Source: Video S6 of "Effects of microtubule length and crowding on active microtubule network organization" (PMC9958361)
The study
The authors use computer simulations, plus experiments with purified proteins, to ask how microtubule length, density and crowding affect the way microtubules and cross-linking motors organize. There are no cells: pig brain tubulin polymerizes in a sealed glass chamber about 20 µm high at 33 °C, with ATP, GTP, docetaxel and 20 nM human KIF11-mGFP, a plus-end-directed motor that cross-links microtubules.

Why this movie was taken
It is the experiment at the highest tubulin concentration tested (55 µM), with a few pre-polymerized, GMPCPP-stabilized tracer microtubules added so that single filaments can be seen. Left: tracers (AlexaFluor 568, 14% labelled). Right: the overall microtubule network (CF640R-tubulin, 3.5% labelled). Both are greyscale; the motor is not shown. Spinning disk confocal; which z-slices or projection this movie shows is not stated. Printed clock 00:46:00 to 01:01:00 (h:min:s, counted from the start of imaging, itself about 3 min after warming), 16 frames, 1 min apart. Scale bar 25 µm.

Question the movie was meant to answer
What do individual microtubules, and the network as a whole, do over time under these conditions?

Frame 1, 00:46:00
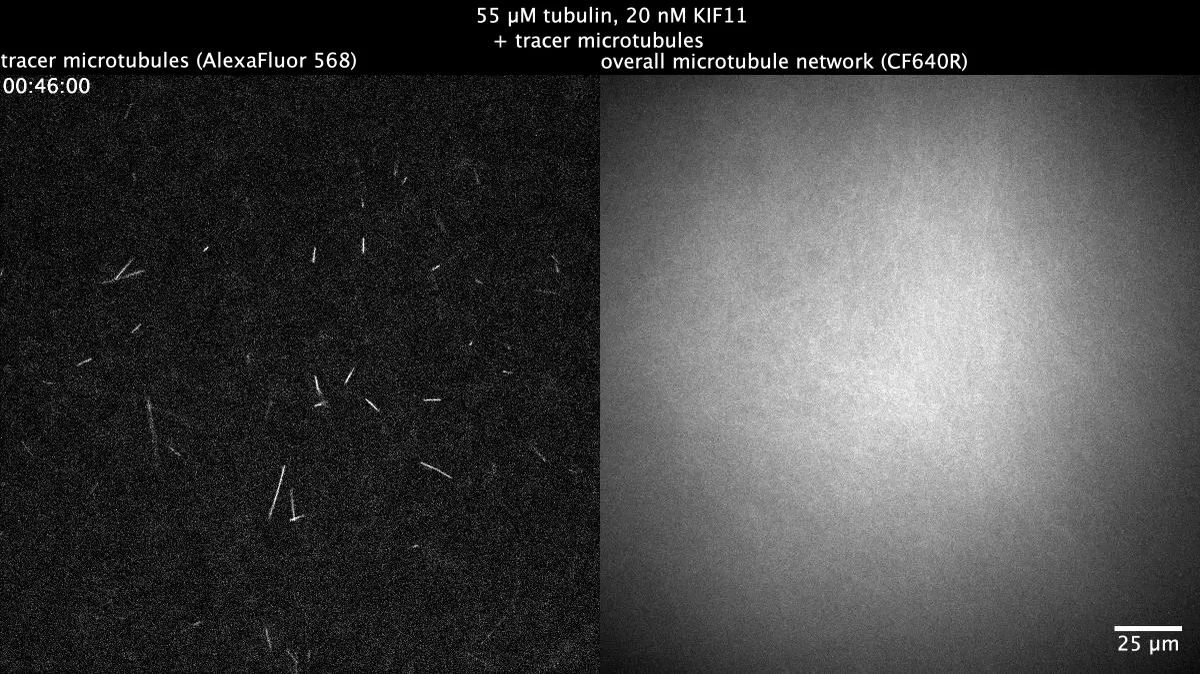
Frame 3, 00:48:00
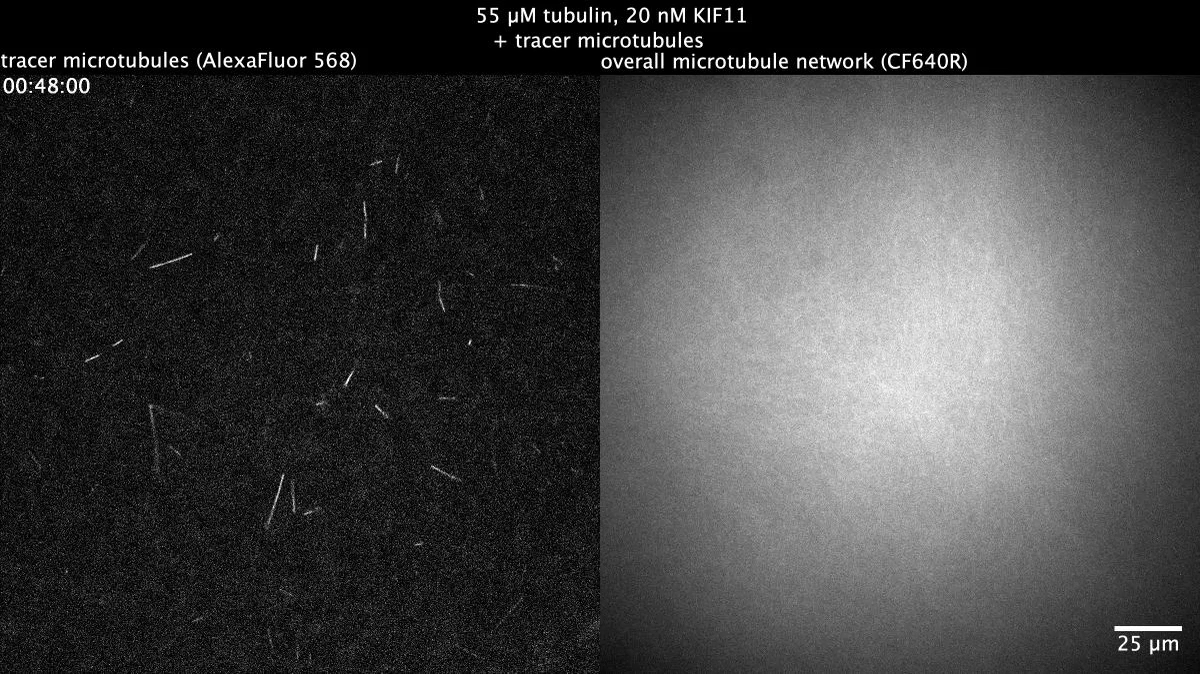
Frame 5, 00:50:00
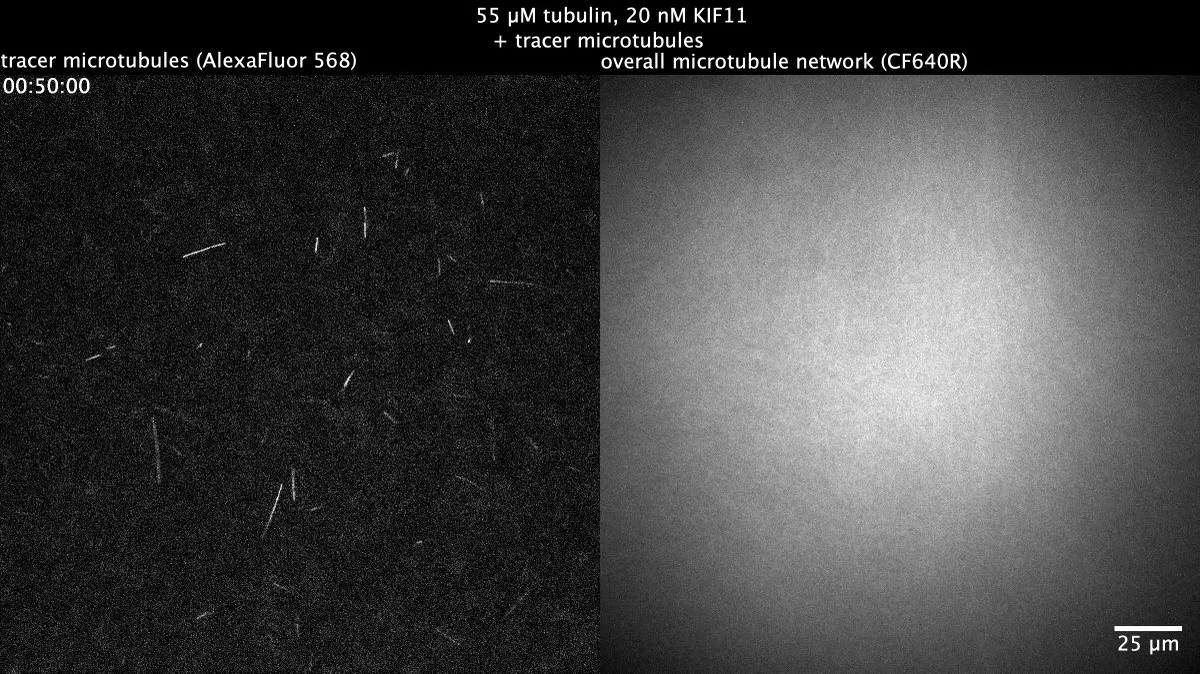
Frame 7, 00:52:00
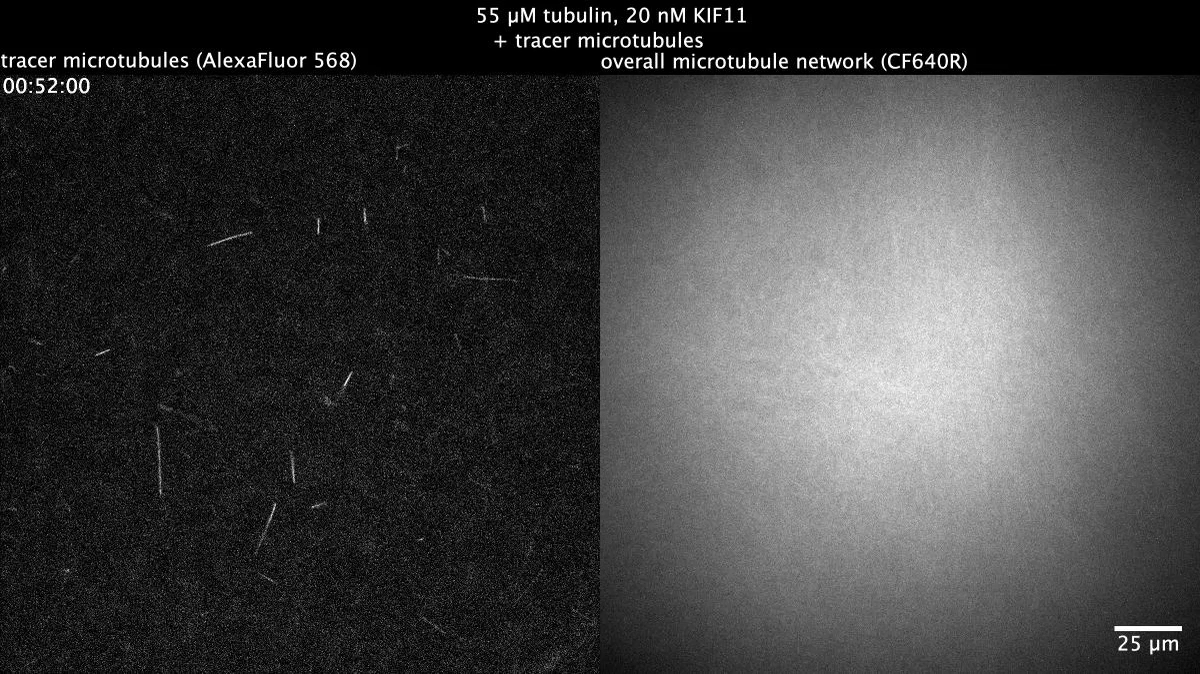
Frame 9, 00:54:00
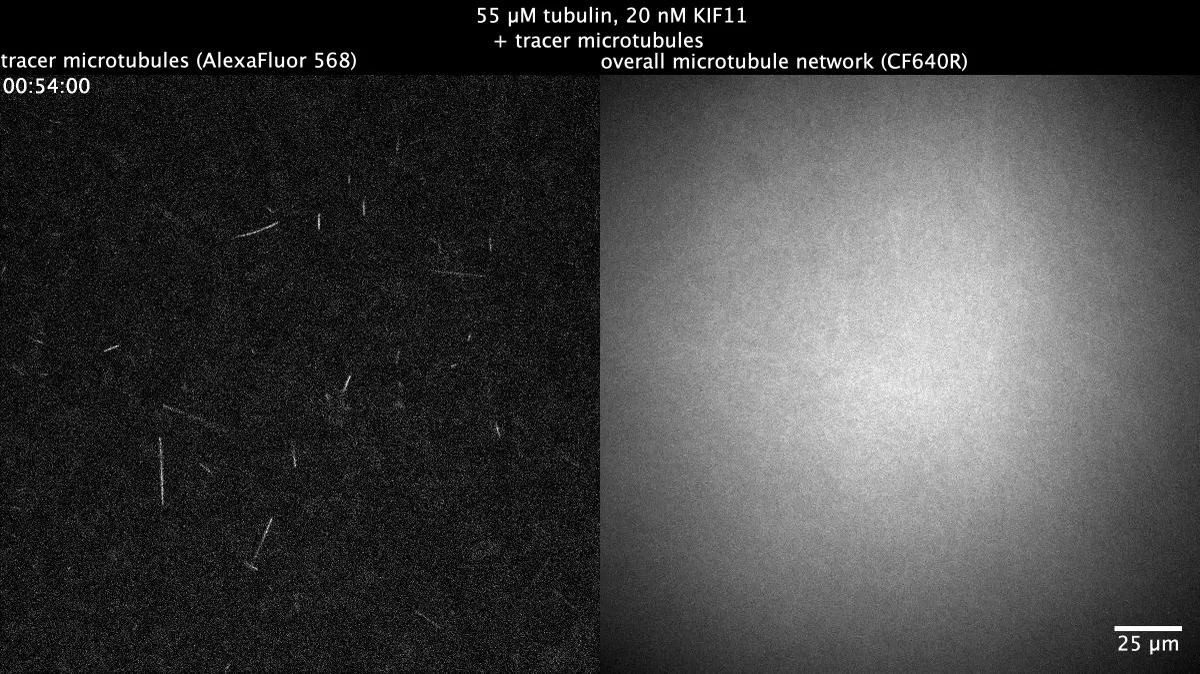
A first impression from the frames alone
One filament runs about 60-70 µm in one direction, mostly faster than a single KIF11 sliding pair allows. Seen: the rod can be followed for about 13 minutes along one gently curving path of roughly 60-70 µm without reversing, averaging about 85 nm/s with minutes near 130-150 nm/s. Established: KIF11 steps at tens of nm/s (about 30 nm/s in the cited model), so an antiparallel pair separates at about 60 nm/s. The path is several filament lengths long, so the tracer must change partners many times while keeping direction. Inference: it rides on neighbours that are themselves moving (relative speeds add), or the local network keeps a coherent polarity bias over tens of µm, or this motor preparation is faster than modelled.

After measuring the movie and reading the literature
One filament outran the network's usual speed
In a dense microtubule network driven by the slow motor KIF11, 1 of 22 tracked filaments travelled about 79 µm in one direction over 13 minutes at about 100 nm/s, three times the average; the authors' own speed histogram has one such extreme filament, undiscussed, and why it is so fast remains untested.

The cause of this fast run is untested: the movie has no motor-free or inhibited control, and the filaments beneath the tracer cannot be seen. The run itself is secure.

KIF11 is slow. Wild-type human KIF11 slides one microtubule along a fixed one at about 27 nm/s, and the model lets each motor walk at 30 nm/s, so a pair could separate at 60 nm/s at most (inference). One tracer in Video S6 beats this in 13 of 13 intervals. Its fitted length stays near 16.5 µm while it moves 78.6 µm, 78.3 µm net, at 100 nm/s on average and 61 to 169 nm/s by the minute. An independent linker gave 99 nm/s, the fastest of 22 tracks; 4 of 22 exceed 60 nm/s. Their mean, 31.8 nm/s, reproduces the published 32.4. The first reader's numbers were slightly low.

Keeping direction is ordinary: a microtubule is polar, and seeds in related KIF11 networks mostly move minus-end first. Changing partners many times is inferred, since partner lengths, and any unlabelled extension of the tracer, are unknown.

The proposed explanation, speeds adding over moving neighbours, is only weakly supported. Five of six neighbouring rods moved partly in its direction, which chance would often give; the sixth ran the opposite way. Tracer pairs show no directional correlation, with few pairs. The network texture does not travel with the tracer: correlation at its displacement was -0.045, whereas 20% injected co-moving texture gave +0.19. A thin or slower carrier remains possible. Most awkwardly, the authors' simulation already has moving partners and yields 0 of 65 tracks above 60 nm/s, though the tracker recovered 11 of 12 injected fast rods. My earlier, stricter track filter recovered only 2 of 12 and is withdrawn. The simulation is a thin layer with 10 µm filaments, so this contrast is suggestive. I put speed addition at about 0.4, unusually fast motors on this filament at 0.25 (a truncated kinesin-5 dimer can step at 100 nm/s), and an unseen cable at 0.2. A faster batch is unlikely given the normal mean.

The paper already holds the number. Figure S6 plots 151 tracks: 16 above 60 nm/s and exactly one at 90-100, probably this one. The passages I read give only the mean, as close to motor speed. What is left as new is small: the length of the run and an unremarked gap between experiment and model. Faster imaging, polarity-marked tracers, photobleached stripes and KIF11 inhibition would decide the cause.

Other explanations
1) Faster-than-modelled KIF11 on this filament (assisted or unloaded motors, or locally more active ones): about 0.25. For: a truncated Eg5 dimer can step at up to 100 nm/s and neck-linker mutants slide at 127-136. Against: wild-type pair sliding is 27.0 ± 2.6 nm/s; a uniformly fast batch conflicts with the population mean of 32. 2) Transport by a local, unseen cable: about 0.2. A thin carrier below about 10% of local texture contrast, or one moving slower than the tracer, is not excluded; a co-moving bulk network is. 3) Contaminating faster motor: about 0.07, no test available. 4) Drift, flow or uneven frame gap: about 3%; other tracks in frames 1-5 have median speed 17-31 nm/s. In frames 6-7 the others do speed up (median 38-50), but that is not when this rod is fastest. 5) Mislinked rods: under 2%. 6) Thermal diffusion: under 1%, inference from 14 same-direction steps.

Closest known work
Nearest: PMC9958361 itself (opened): same data, mean and histogram; left over is only the run length, the per-minute speeds and the contrast with its simulation. PMC9388136 (opened): same group; polarity-marked seeds move mostly minus-end first in KIF11-dominated networks, pair sliding about 30 nm/s; HSET was in excess and no fast outlier appears in the passages read. PMC10987665 (opened): human KIF11 slides microtubules on fixed ones at 27.0 ± 2.6 nm/s, mutants up to 136; isolated pairs. PMC6198040 (opened): KIF11 networks, gliding in self-organization buffer at 33 °C, 30 nm/s in the model. PMC1716758 (opened): maximal Eg5 stepping 100 nm/s. PMC11268426 (opened, abstract passage only): kinesin-14 bundle sliding. PMC8345995 (opened): search words not found.

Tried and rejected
Mislinking; drift or uneven interval; noise at faint frames; scale error; bulk co-moving network (the first flow test, a check, was dominated by static pattern). Local polarity domain: not supported, low power. My earlier simulation test used ≥8-point tracks, which an injection control showed to be nearly blind to fast rods (2 of 12 recovered); replaced by ≥4-point tracks (11 of 12 recovered; 0 of 65 fast). With ≥3 points, max is 53.7 nm/s, still 0 of 91 above 60. Isolated steps to 150 nm/s in a check are probably mislinks: they do not survive linking into tracks.

